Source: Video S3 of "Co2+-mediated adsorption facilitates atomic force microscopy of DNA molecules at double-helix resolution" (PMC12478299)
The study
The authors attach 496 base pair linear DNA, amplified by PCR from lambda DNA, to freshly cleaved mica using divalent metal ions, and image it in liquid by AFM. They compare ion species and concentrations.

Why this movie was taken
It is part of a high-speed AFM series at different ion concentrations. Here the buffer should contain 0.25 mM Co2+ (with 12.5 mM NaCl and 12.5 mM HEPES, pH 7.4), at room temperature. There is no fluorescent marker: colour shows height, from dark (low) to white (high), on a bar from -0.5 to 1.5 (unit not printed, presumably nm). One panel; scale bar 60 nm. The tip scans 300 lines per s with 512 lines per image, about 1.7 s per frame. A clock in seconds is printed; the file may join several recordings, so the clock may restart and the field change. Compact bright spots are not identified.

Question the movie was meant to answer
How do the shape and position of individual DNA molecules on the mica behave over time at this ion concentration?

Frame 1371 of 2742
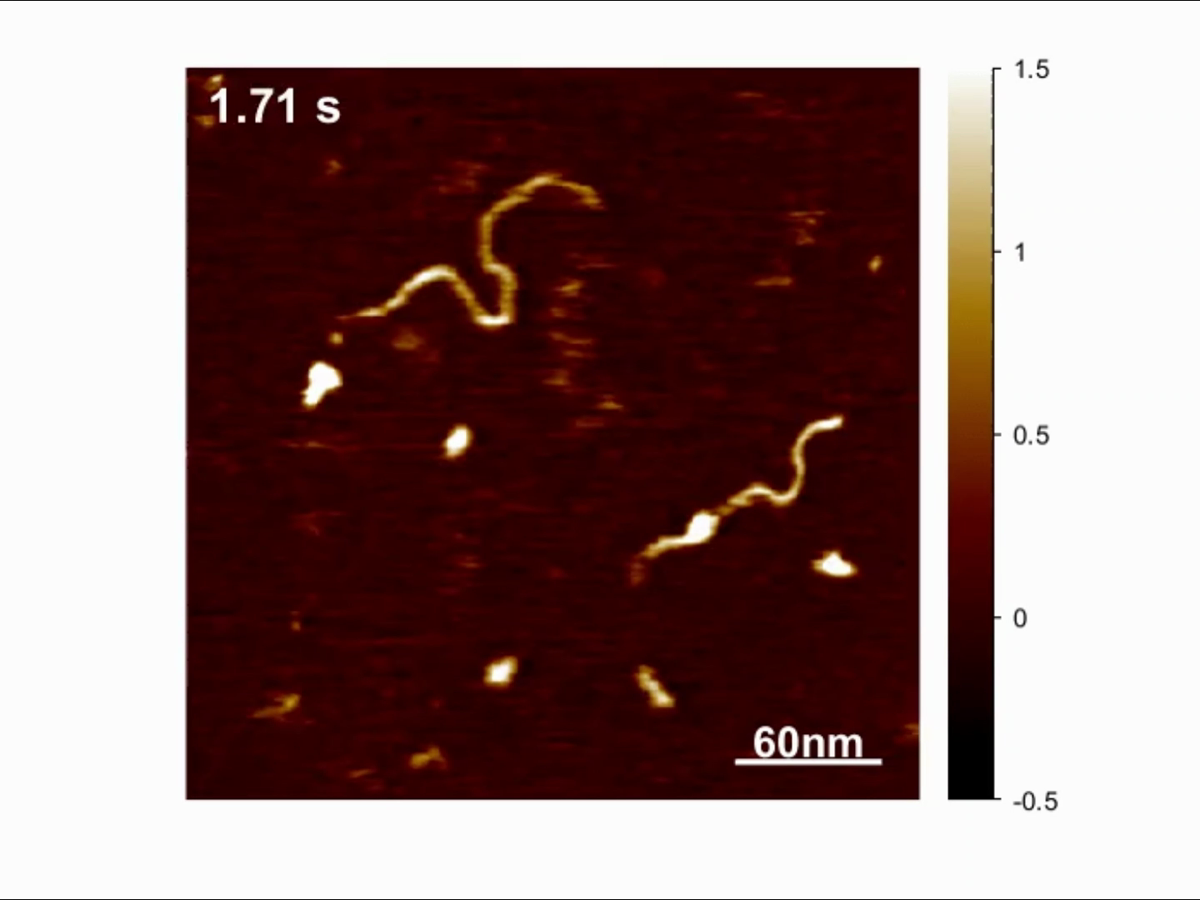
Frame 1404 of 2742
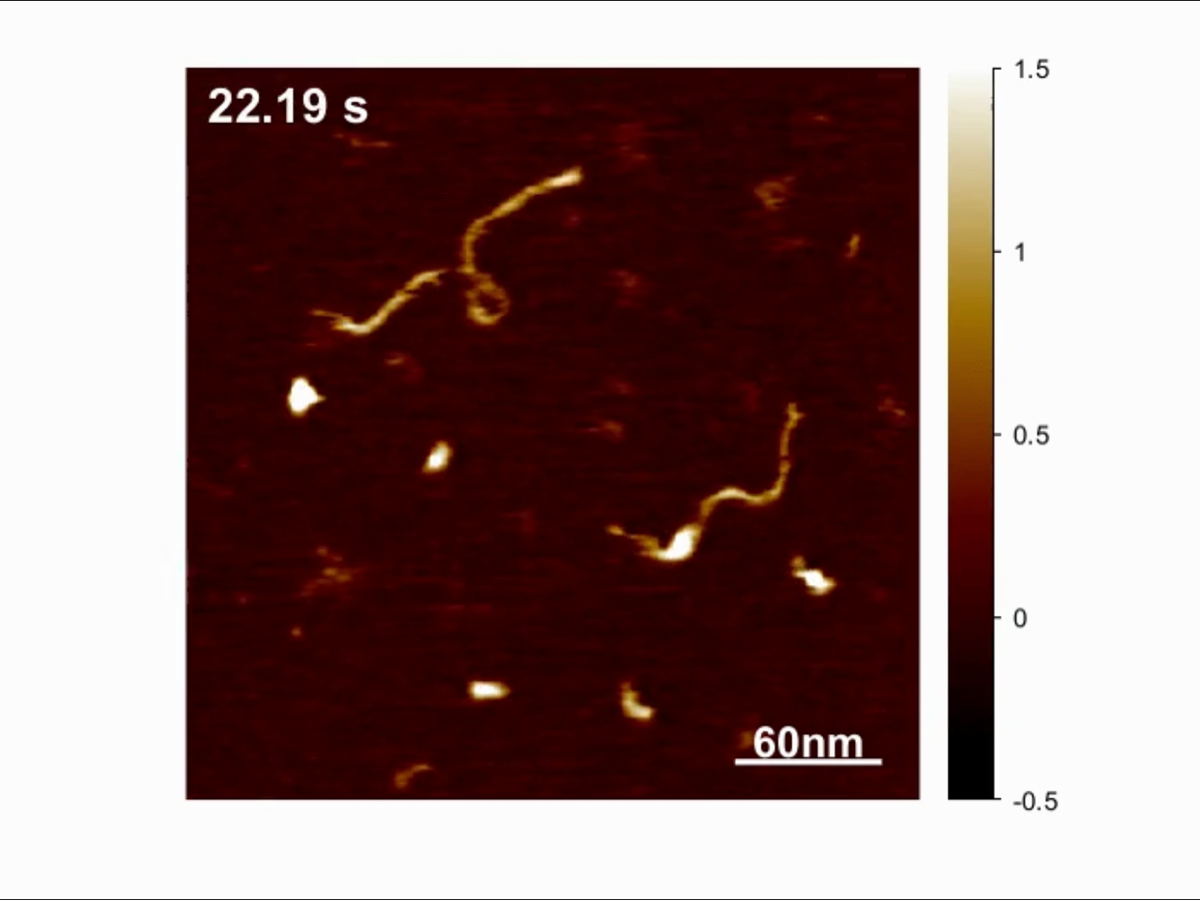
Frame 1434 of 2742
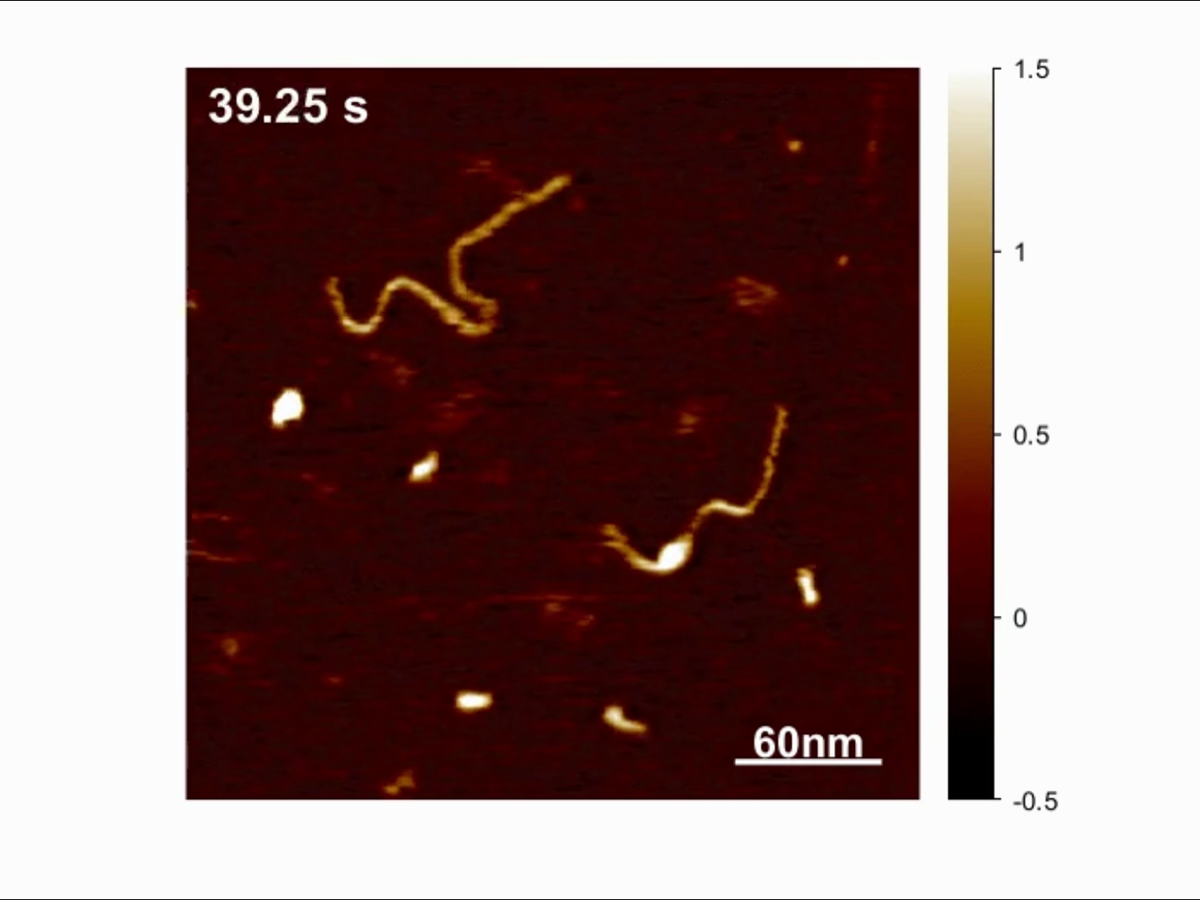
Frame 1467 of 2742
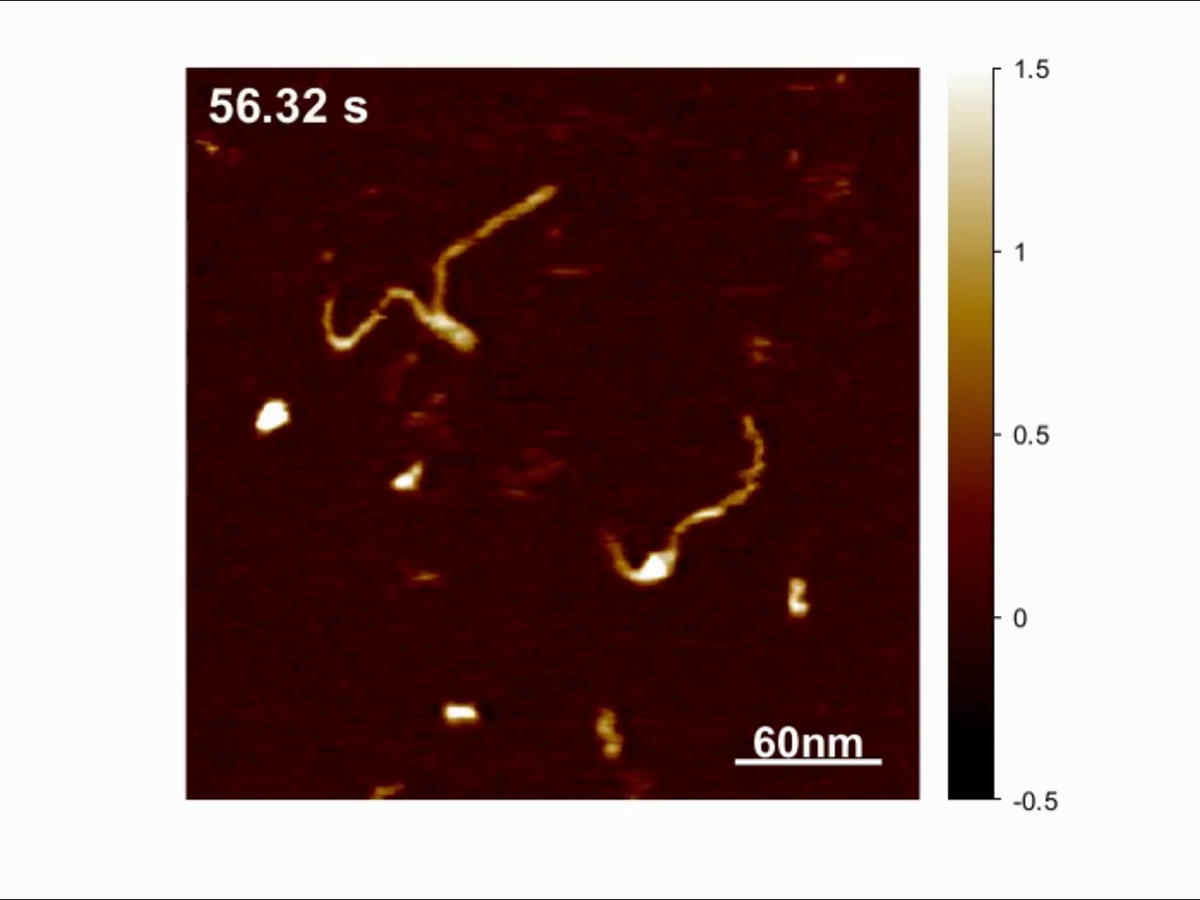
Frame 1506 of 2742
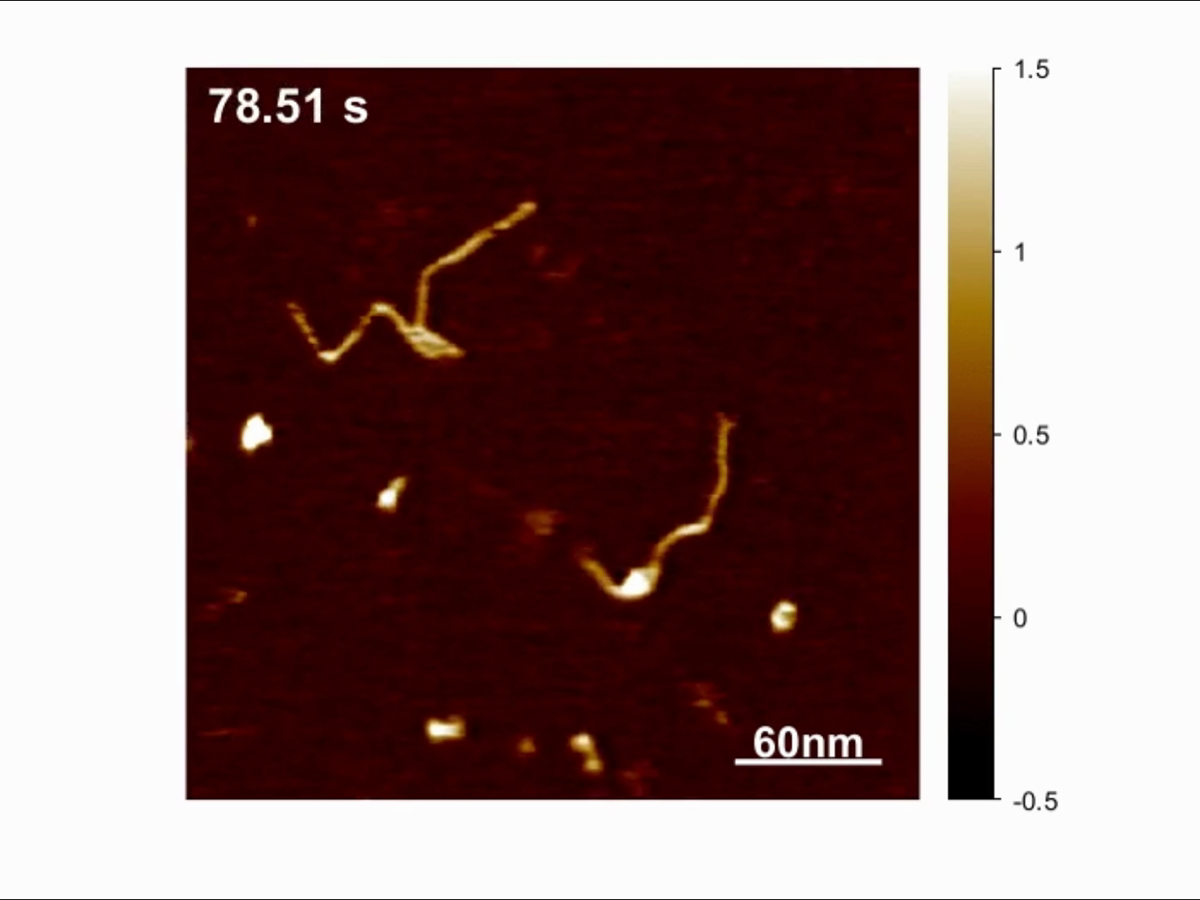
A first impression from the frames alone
Tight folds in three separate molecules all form near mid-contour, which could mark a flexible site in the shared sequence. Seen: the 3E upper duplex folds repeatedly at one bend (loop by 10 s, stub at 42.7–80 s, corner from 124.6 s, reopened and closed near 162 s). The 3F right duplex ends as a hairpin, and the 3G duplex forms a stub that opens into a small ring. Rough tracing by eye puts the 3E bend about halfway along the duplex and the 3F and 3G folds at about 0.4–0.6 of the visible length. Known: every molecule should be the same 496 bp product, and bends this tight are costly for a polymer with a persistence length near 50 nm. Inference: a flexible or curved sequence, or damage recurring at one site, could place the folds. Chance is a real alternative: only three molecules are involved, two look incomplete, their ends cannot be told apart, and a fold near the middle is the easiest to recognise.

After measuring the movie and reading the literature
DNA folds show no shared mid-molecule site
Three DNA molecules do fold tightly, two of them near the middle and one about a third of the way along, but in 37 traced molecules from the same paper the strongest bend lay near the middle in only 7, about what chance gives, so the movies do not show a shared weak point in the sequence.

First, what could not be tested: the ends are unlabelled and the sequence was not varied, so a hinge cannot be ruled out base by base. What can be asked is whether bends gather at one place. They do not.

The folds exist in 3 of 3 molecules. In 3E one bend loops, closes to a stub and reopens; in 3F a kink sharpens into a hairpin; in 3G a corner collapses into a stub and later opens to a ring. Traced along the contour they lie at 0.51-0.54 (3E, open frames), 0.47-0.50 (3F) and 0.32-0.37 (3G), so 2 of 3 are central. From the nearer end that is about 87, 63 and 45 nm. 3F and 3G are not incomplete: they match the usual 136 +/- 5 nm. 3E, at 178-181 nm, is the unusual one; why is unknown.

I then traced isolated, open molecules in Videos S1-S4, counting each once. The strongest time-averaged bend was within a tenth of the length from the centre in 7 of 37, against 8.8 expected; positions fit a uniform spread (p = 0.84). Molecules of normal length give 6 of 32. Fluctuation over time is not concentrated at the centre either (9 of 37, 12.3 expected). Simulated chains bending as much as the real ones give 9.2 central maxima without a hinge and 17.4 with a moderate one, so a strong shared hinge would have shown.

Some measurements lean the other way. Among the sharpest bends, 3 of 8 above 60 degrees and 2 of 4 above 70 degrees are central, and one uncounted molecule in 2A bends most at 0.49. There is also a mild bump a third of the way along, not significant over all positions (p = 0.31). These are too few to support a site, but a weak or rare one is not excluded. Closed hairpins were left out of the automatic set.

Why each molecule folds is untested. The paper says behaviour at 0.25 mM cobalt is variable, sometimes tip-affected, and suggests uneven cobalt in the mica; its Fig. 5 plots circularity variance, not fold position, and Figs. 1 and 6 do not address it. The nearest opened study found DNA in solution AFM to bend as a uniform rod. A true positioned bend, as reported for the IL2RA promoter, recurs at one place across molecules. Here the ordinary reading suffices.

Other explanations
1. Strong flexible or curved site at mid-contour in every molecule: predicts clear central clustering; 7/37 seen, near-excluded by the matched simulation. About 4%.
2. Hinge that acts only in rare, closed hairpins: not tested by open contours. Of the three flagged folds 2 are central and 1 is not; the sharpest open bends lean central (3/8) without significance. Cannot be excluded.
3. Site near 0.32 from one end: mean-bend peak 24.3 deg, p = 0.31 over all positions; 13/37 maxima in 0.26-0.36, p = 0.12, window chosen after looking. About 5%.
4. Damage at a random place in one molecule: fits repeated folding at one place in 3E or 3G; gives no shared site. Not separable from pinning.
5. Tip pushing: mentioned by the paper, not separable here.
6. 3E is a joined molecule, another product or a mis-scaled recording: seen only as length, 178-181 nm against 136 +/- 5 nm. The other 3E molecule reaches 118-120 nm excluding mass in its bright blob, which speaks against simple over-scaling (inference).

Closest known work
PMC12478299 (source, opened): same molecules; reports mobility, patchy adsorption and tip effect, not fold positions.
PMC4267637 (opened passages): solution AFM of DNA on mica; DNA behaves as a uniform elastic rod, kinks statistically negligible. Nearest to the present result. Differs: Mg2+, another DNA, no map of position along the molecule. What is left here is only a negative position check in this paper's movies.
PMC3076448 (opened passages): time-lapse AFM in Ni2+ where curvature and a supercoil do recur at one position in the IL2RA promoter after orienting molecules; what a positive result would look like.
PMC9569629 (opened passages): end label that would remove the end ambiguity; method only.
PMC3834817 and PMC3737528 (abstracts in search only): strong bending and kinking of DNA.

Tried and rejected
- First automatic trace returned no output; rerun at half resolution.
- 3G frame 2146 trace (0.50, L = 168 nm) discarded as probably misrouted; it would have favoured the claim.
- Guided traces of 1C, 2E (L = 146, 160 nm; overlap or uncertain end) and 2A (largest bend 72 deg at 0.49, L = 145 nm, one end frayed) were not counted. The 2A value would favour the claim.
- 0.26-0.36 enrichment looked suggestive; not significant in a check.
- First power simulation bent less than the data; repeated with matched bending.
- Two duplicate tracks removed by shape before counting.
- No sequence-based prediction: the lambda sequence was not available.

